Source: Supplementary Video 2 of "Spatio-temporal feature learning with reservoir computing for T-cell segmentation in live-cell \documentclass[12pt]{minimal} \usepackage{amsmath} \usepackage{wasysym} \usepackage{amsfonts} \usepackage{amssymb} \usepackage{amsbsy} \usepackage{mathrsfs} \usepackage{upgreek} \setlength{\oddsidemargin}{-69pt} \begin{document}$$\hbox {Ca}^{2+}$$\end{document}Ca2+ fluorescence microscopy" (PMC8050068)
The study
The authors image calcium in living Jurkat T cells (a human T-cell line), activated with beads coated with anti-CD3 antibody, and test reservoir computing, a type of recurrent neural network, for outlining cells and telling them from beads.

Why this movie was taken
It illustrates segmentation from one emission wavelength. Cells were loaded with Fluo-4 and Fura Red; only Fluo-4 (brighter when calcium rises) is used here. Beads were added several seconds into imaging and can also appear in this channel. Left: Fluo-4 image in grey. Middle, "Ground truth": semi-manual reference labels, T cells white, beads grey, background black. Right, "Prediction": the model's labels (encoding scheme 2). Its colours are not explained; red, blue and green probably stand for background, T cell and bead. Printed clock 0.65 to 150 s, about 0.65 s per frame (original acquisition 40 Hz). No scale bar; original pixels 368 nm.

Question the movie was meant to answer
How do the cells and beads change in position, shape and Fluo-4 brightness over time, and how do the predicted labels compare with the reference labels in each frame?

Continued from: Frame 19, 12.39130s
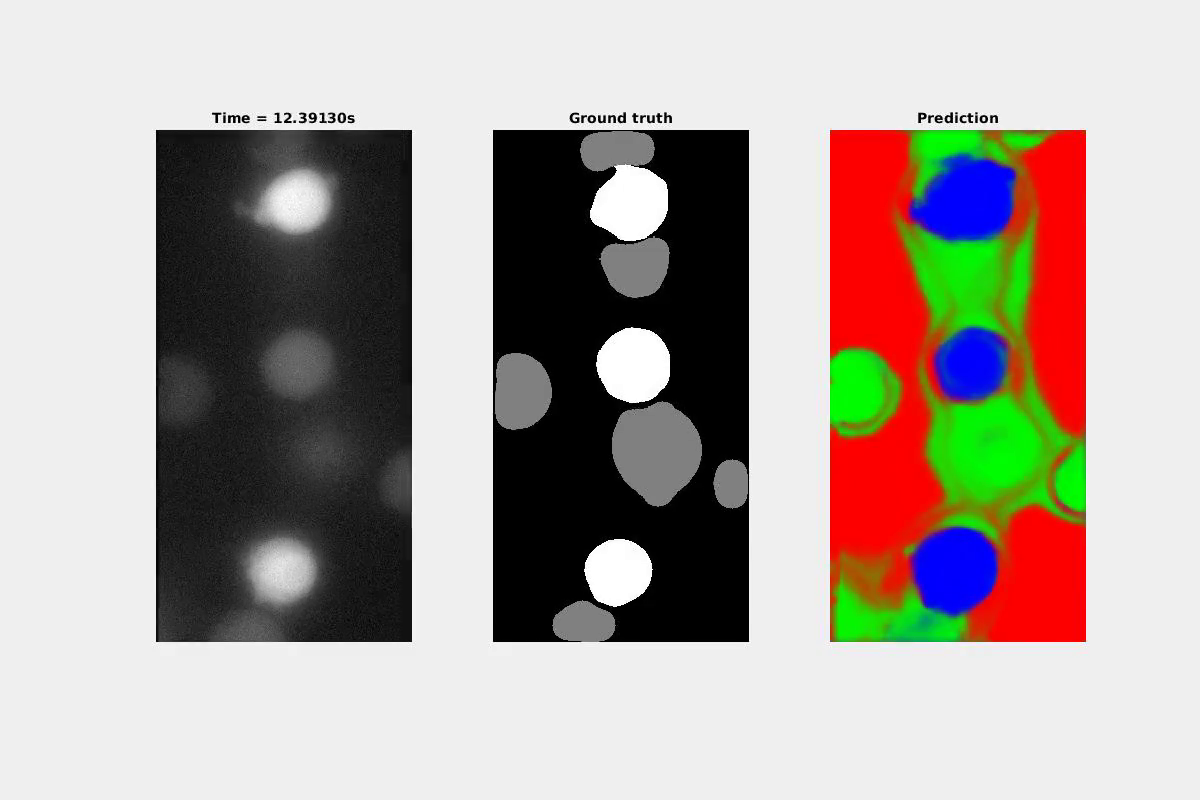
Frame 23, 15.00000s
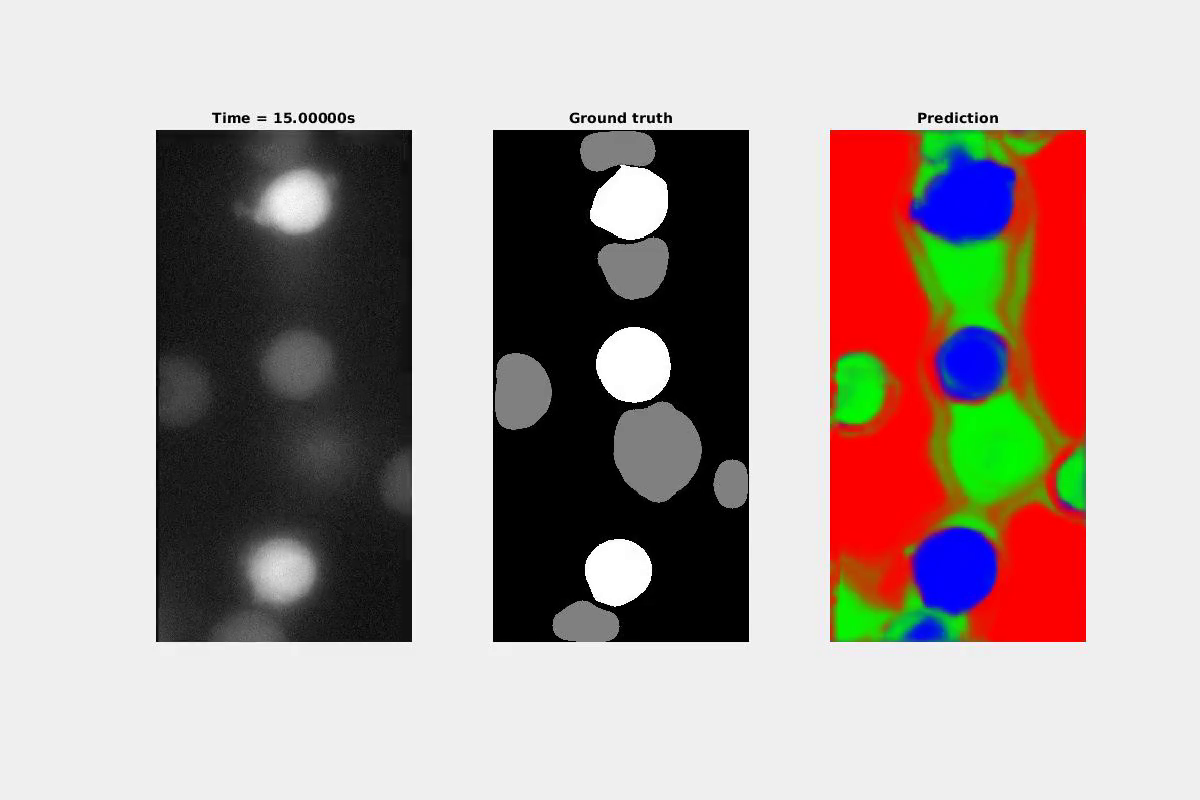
The lower T cell keeps dimming, now about 12% above background since 5.9 s, while the middle cell shows no clear rise of its own. The lower cell dims even as bead light around it grows, so a loss within this cell is likelier than a general dimming of the field; whether calcium or dye is lost cannot be told. About nine seconds have passed since a bead mask first touched the middle cell, and its silence is compatible with either no receptor engagement or the usual signalling delay.

The beads hold still and brighten more slowly, so their arrival is nearly complete. The reference changes only by small trims.

The model changes more than the scene. Probable cell label becomes a solid core in the bead under the lower cell and spreads from the upper cell into the bead beyond it, with traces in the edge bead. The beads brighten only moderately, so the network's recurrent memory probably contributes as well as their cell-like brightness. The cell label in the spot below the middle cell instead fades, and the middle cell's own label firms up, so the ambiguity I described is not general. The bead sheet narrows toward the reference, but the bead beside the middle cell loses its outer part.

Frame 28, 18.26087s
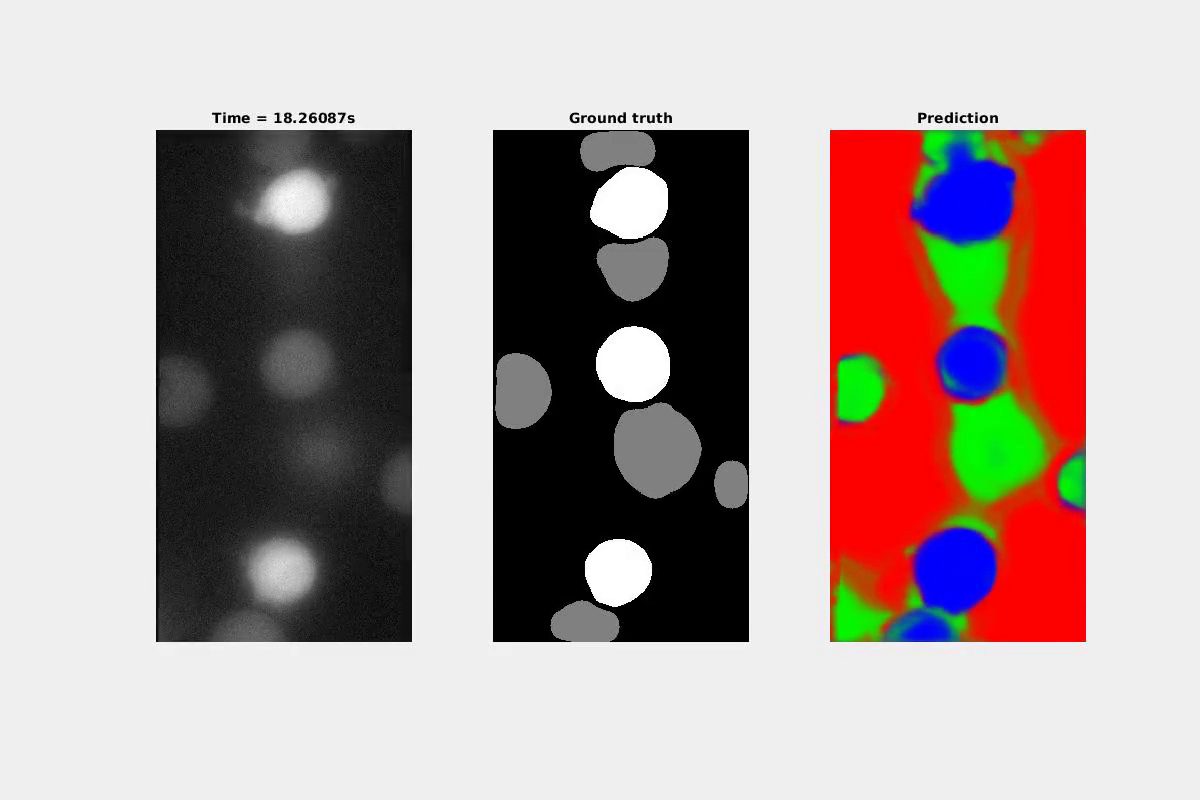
The lower T cell continues its steady loss of Fluo-4, about 16% above background since 5.9 s, while the middle cell stays level. No cell moves or changes outline, and the upper cell keeps its protrusion. If the lower cell's fall is calcium, pumps could be clearing a level raised before filming; dye loss remains possible. Roughly twelve seconds after a bead mask first touched the middle cell, a delay in signalling from the T-cell receptor to ER release remains possible, but so does a lack of receptor engagement. The beads barely move or sharpen and are near their full brightness, so most have probably come to rest.

With the beads this steady, the model's changes probably reflect its recurrent memory converging. Uncertain label around the middle cell and its neighbouring beads steadily fades, including the strands toward the edge bead and lower cell, leaving borders closer to the reference. Its errors strengthen too: probable cell label broadens in the bead under the lower cell and in the one beyond the upper cell. Accumulated evidence therefore sharpens borders without reliably correcting identity.

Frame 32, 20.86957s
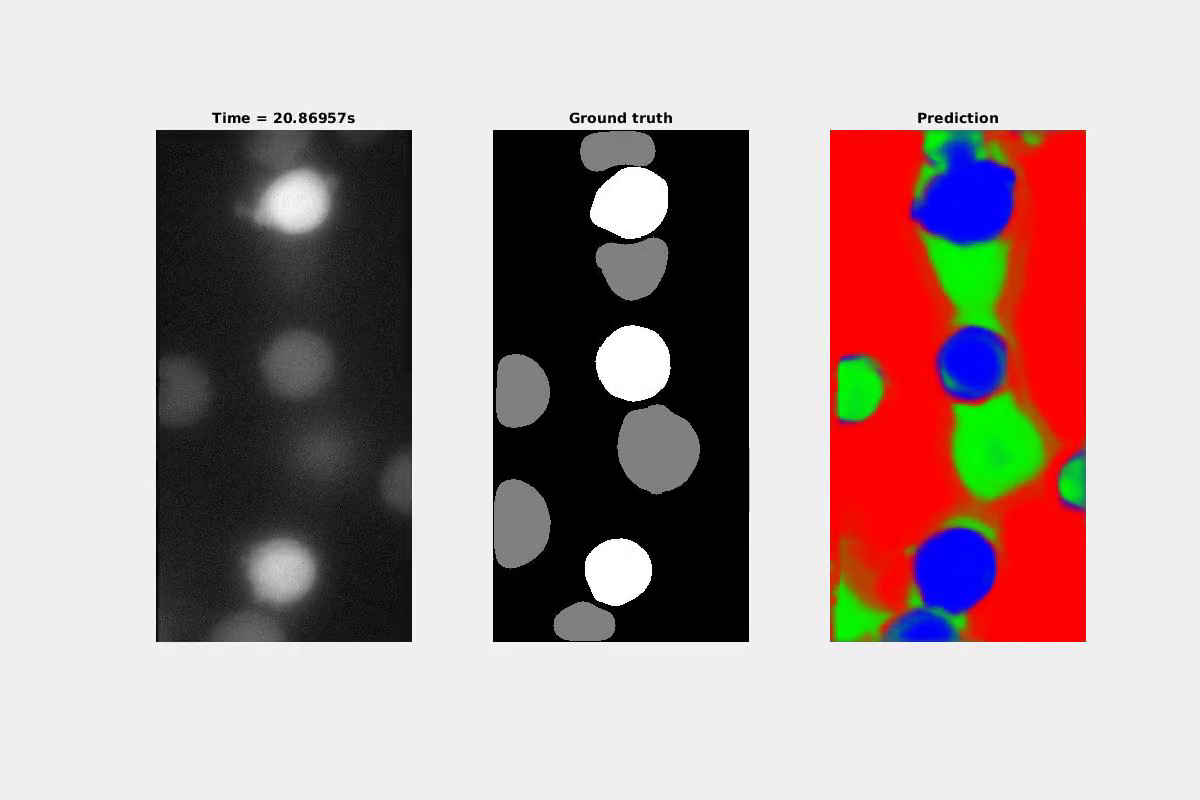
The lower T cell is still dimming, by roughly a fifth above background since 5.9 s, while the middle cell stays level about 15 seconds after a bead mask first touched it. The lower cell's fall is smooth, which suits gradual calcium clearance or dye loss better than the end of a spike. The beads already visible stay put, but another may be arriving. The reference adds a small bead at the edge of the field, between the bead beside the middle cell and the corner haze, and 0.65 s later enlarges it to roughly cell size. Fluo-4 shows no distinct object there, but earlier reference beads also preceded their haze, so this is plausibly a bead not yet visible. If so, bead arrival is not complete.

The reference simultaneously drops the opposite edge bead, although Fluo-4 still shows it unchanged and the model keeps it, so this is probably an annotation lapse rather than bead loss. The model misses most of the new mask, but its weak bead label extends faintly from the corner toward it, perhaps tracking diffuse light too weak to see here.

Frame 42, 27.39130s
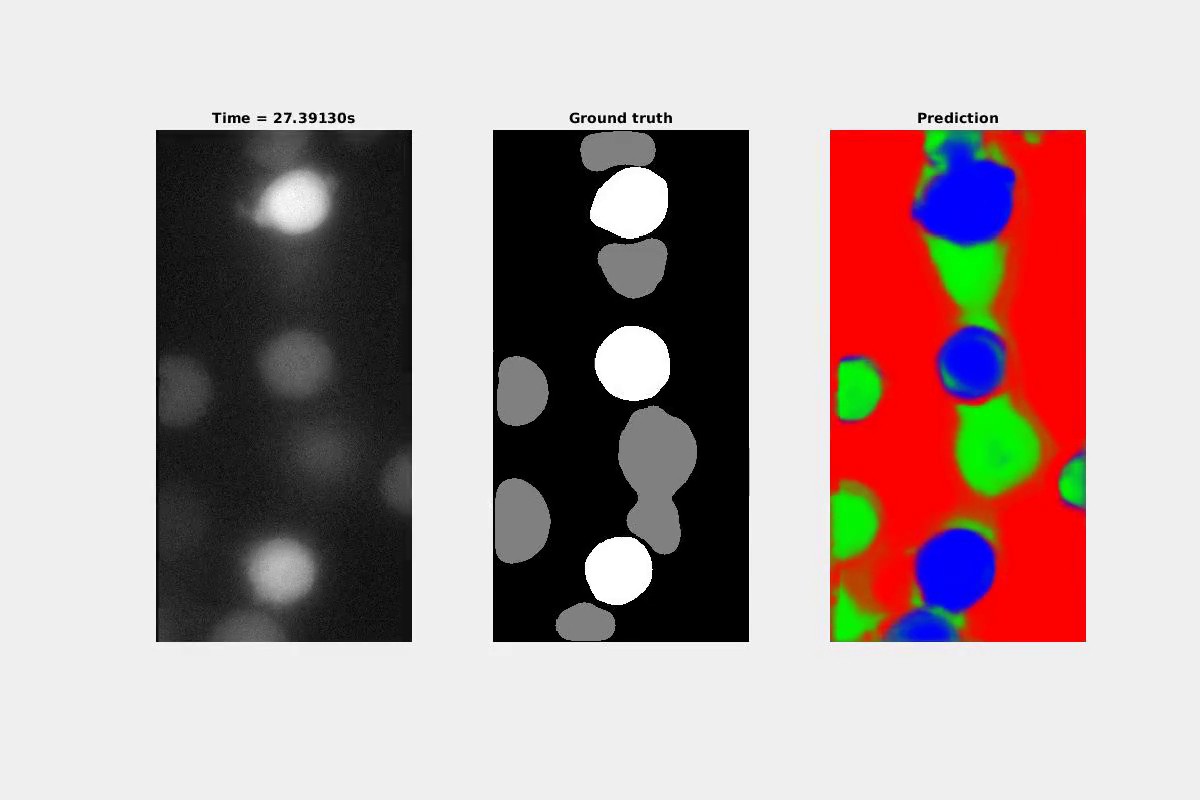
The lower T cell has lost about a quarter of its Fluo-4 signal since 5.9 s, while the middle cell shows no rise about 21 seconds after a bead mask first touched it. The established beads fade by only a few percent over the same seconds, so bleaching shared by the whole field explains little of the lower cell's fall. Calcium clearance from a raised start, or dye loss, fits better. For the middle cell, beads that have not engaged receptors or a slow response both remain possible; anti-CD3 responses of Jurkat cells vary in onset (PMC3893272).

A late bead is arriving, as I suggested: a very faint haze now appears at the edge of the field where the reference had already placed one. The model picks it up abruptly by 22.2 s, then fills it into a rounded bead close to the reference, probably by accumulating weak light over successive frames.

The reference now adds a lobe joining the bead below the middle cell to the lower cell. Fluo-4 shows no distinct object there and the model gives only weak label nearby, so this could be another dim bead arriving or a redrawing; it does not establish contact.

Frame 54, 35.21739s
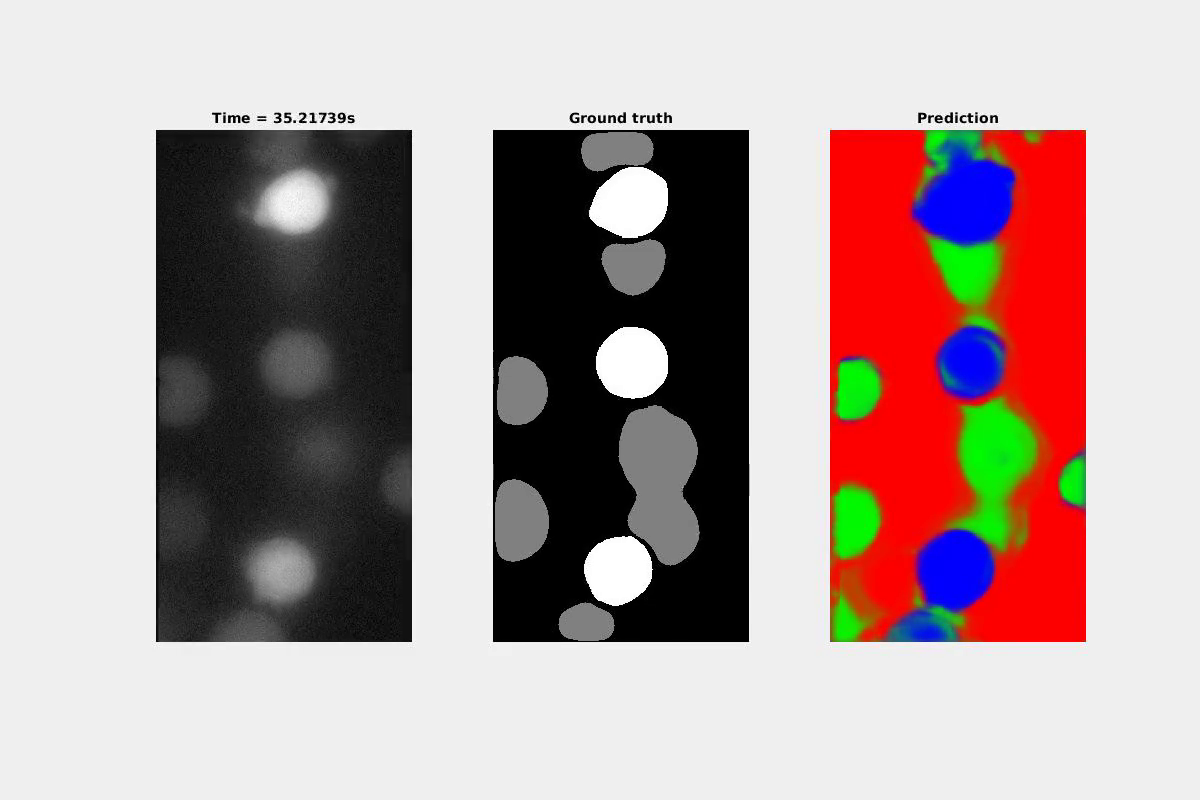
The lower T cell keeps fading and has now lost about a third of its Fluo-4 signal since 5.9 s, while the middle cell shows no rise about 29 seconds after a bead mask first touched it. For the middle cell, ER release without a visible Fluo-4 rise is unlikely, so any receptor engagement so far has been absent, too weak or still stalled upstream. The lower cell's slowing fall resembles calcium clearance, though Fluo-4 alone cannot separate this from dye loss.

Beads keep arriving. The late bead at the edge of the field is now clearer, and the model's outline of it tightens. A further bead near the lower cell also becomes more likely than a redrawing. The reference enlarges that lobe by 28.7 s, a trace of haze gathers there from about 30 s, and the model, which sees only Fluo-4, builds bead label over it, reaching a continuous strand by 35 s. The haze is still too diffuse to show an object, so contact remains unproven.

The mistaken cell label in the bead under the lower cell weakens to a mixture, so that error is not fixed in memory as I implied.

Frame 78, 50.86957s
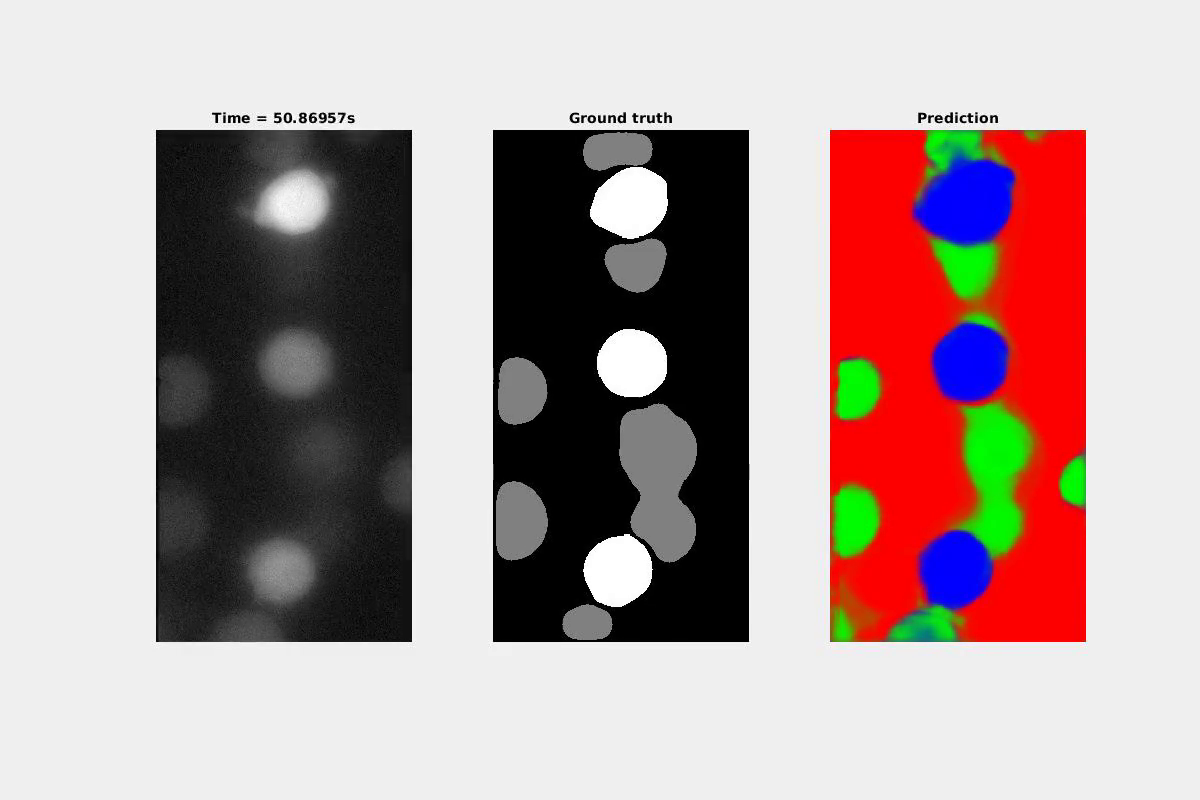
The middle T cell begins a clear calcium-like rise, the first candidate response in this movie. Its Fluo-4 signal turns upward at about 39 s, roughly 32 s after bead light first appeared, and is already some 40% higher above background, while its outline, position and edge sharpness hold, which argues against a focus shift. Over the same interval the lower cell loses another 15% and established beads about 10%, so a brighter lamp or display does not explain the climb. In T cells generally, the delay fits receptor signalling leading to IP3-driven ER release and ORAI entry, although Jurkat cells on anti-CD3 surfaces usually rise more sharply (PMC3893272). Spontaneous calcium drift remains possible, and contact with the bead below it is still unproven.

The model's label for this cell becomes solid and matches the reference at about 40 s, then overshoots it by about a quarter in area, probably because the brighter cell and its glow now stand apart from the beads.

A faint haze now supports the late bead near the lower cell, where the model's strand fills into a lobe. Mistaken cell label continues to recede from the beads under the lower cell and beyond the upper one.

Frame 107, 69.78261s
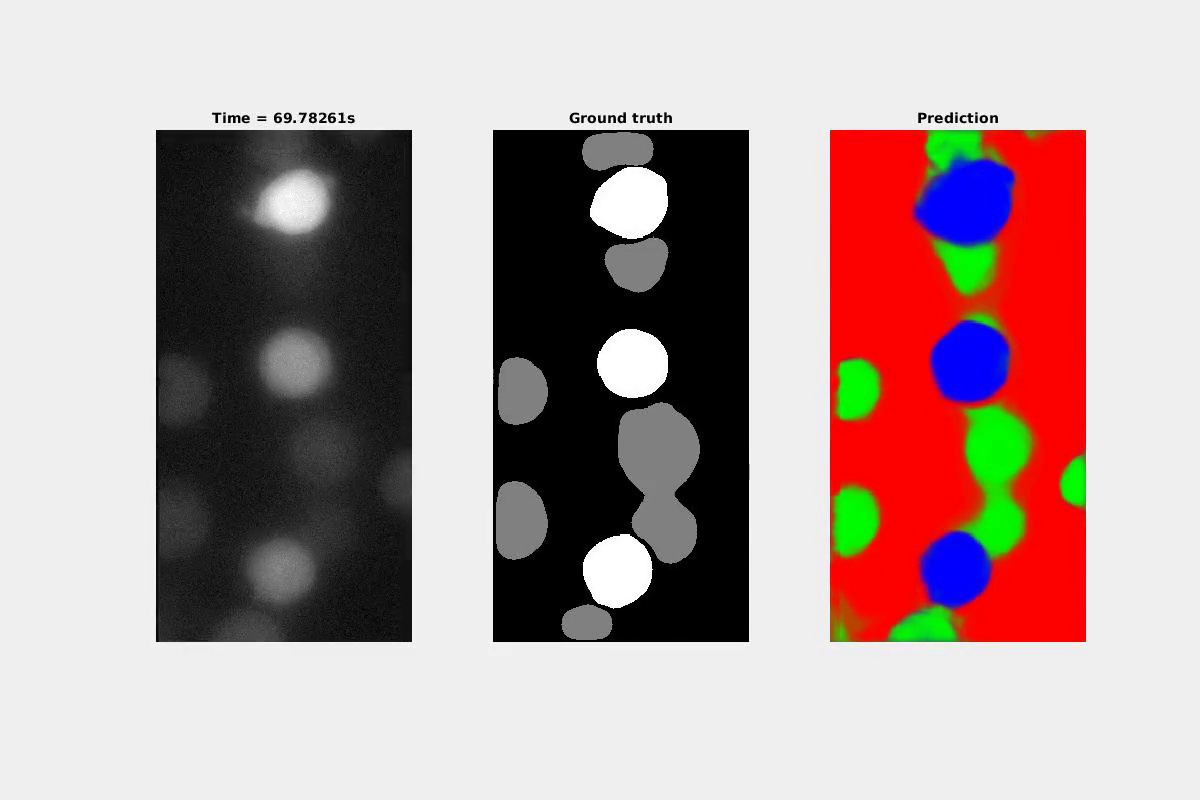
The middle T cell keeps rising, more slowly, and now stands about 75% above its level before the rise. Its Fluo-4 signal passes that of the lower cell at about 58 s, because the lower cell loses a further 14% while the beads lose 10% or so. The two cells change in opposite directions in the same field, so the cause lies in the cells rather than in illumination. In T cells generally, a smooth ramp toward a sustained level fits ER release followed by ORAI entry, but Fluo-4 alone cannot exclude slow calcium drift. The middle cell neither spreads nor moves toward the bead below it, so nothing visible shows a contact being built. The lower cell may be clearing calcium raised before filming, or losing dye. The upper cell stays brightest.

The beads stay in place; the one below the middle cell is gradually becoming a more sharply bounded disc. The model nearly clears its mistaken cell label from the beads under the lower cell and beyond the upper one, probably as repeated evidence and their dimmer light separate them from cells. It still marks the edge bead that the reference omits, which Fluo-4 supports.

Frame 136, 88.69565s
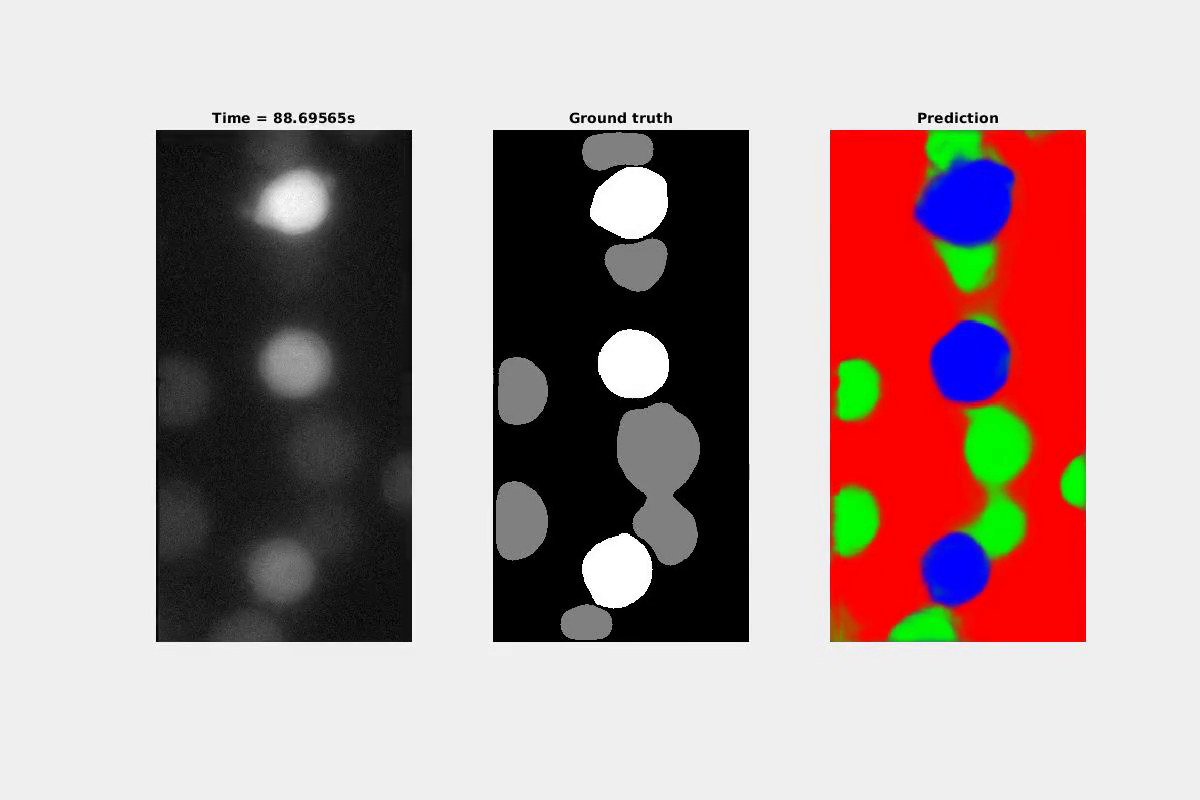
The middle T cell approaches a calcium-like plateau at about 1.85 times its earlier level, gaining only a few percent over these 19 seconds. In T cells generally, such a plateau needs ORAI entry to balance calcium pumping out of the cell and back into the ER. The lower cell meanwhile loses another 10%, more than the beads do, so bleaching shared with them is not a full explanation; slowing calcium clearance or dye loss fits its decelerating fall. The upper cell stays brightest. None of the three spreads or moves, so the movie shows no mechanical sign of a bead contact, but a rise of this size does not need one to be visible.

The beads stay in place, with the one below the middle cell still sharpening slowly, and the reference barely changes. The model clears almost all the mistaken cell label from the bead under the lower cell, and its corner call disappears. The lower cell's predicted border softens and shrinks slightly, probably because its fading signal is becoming more bead-like.

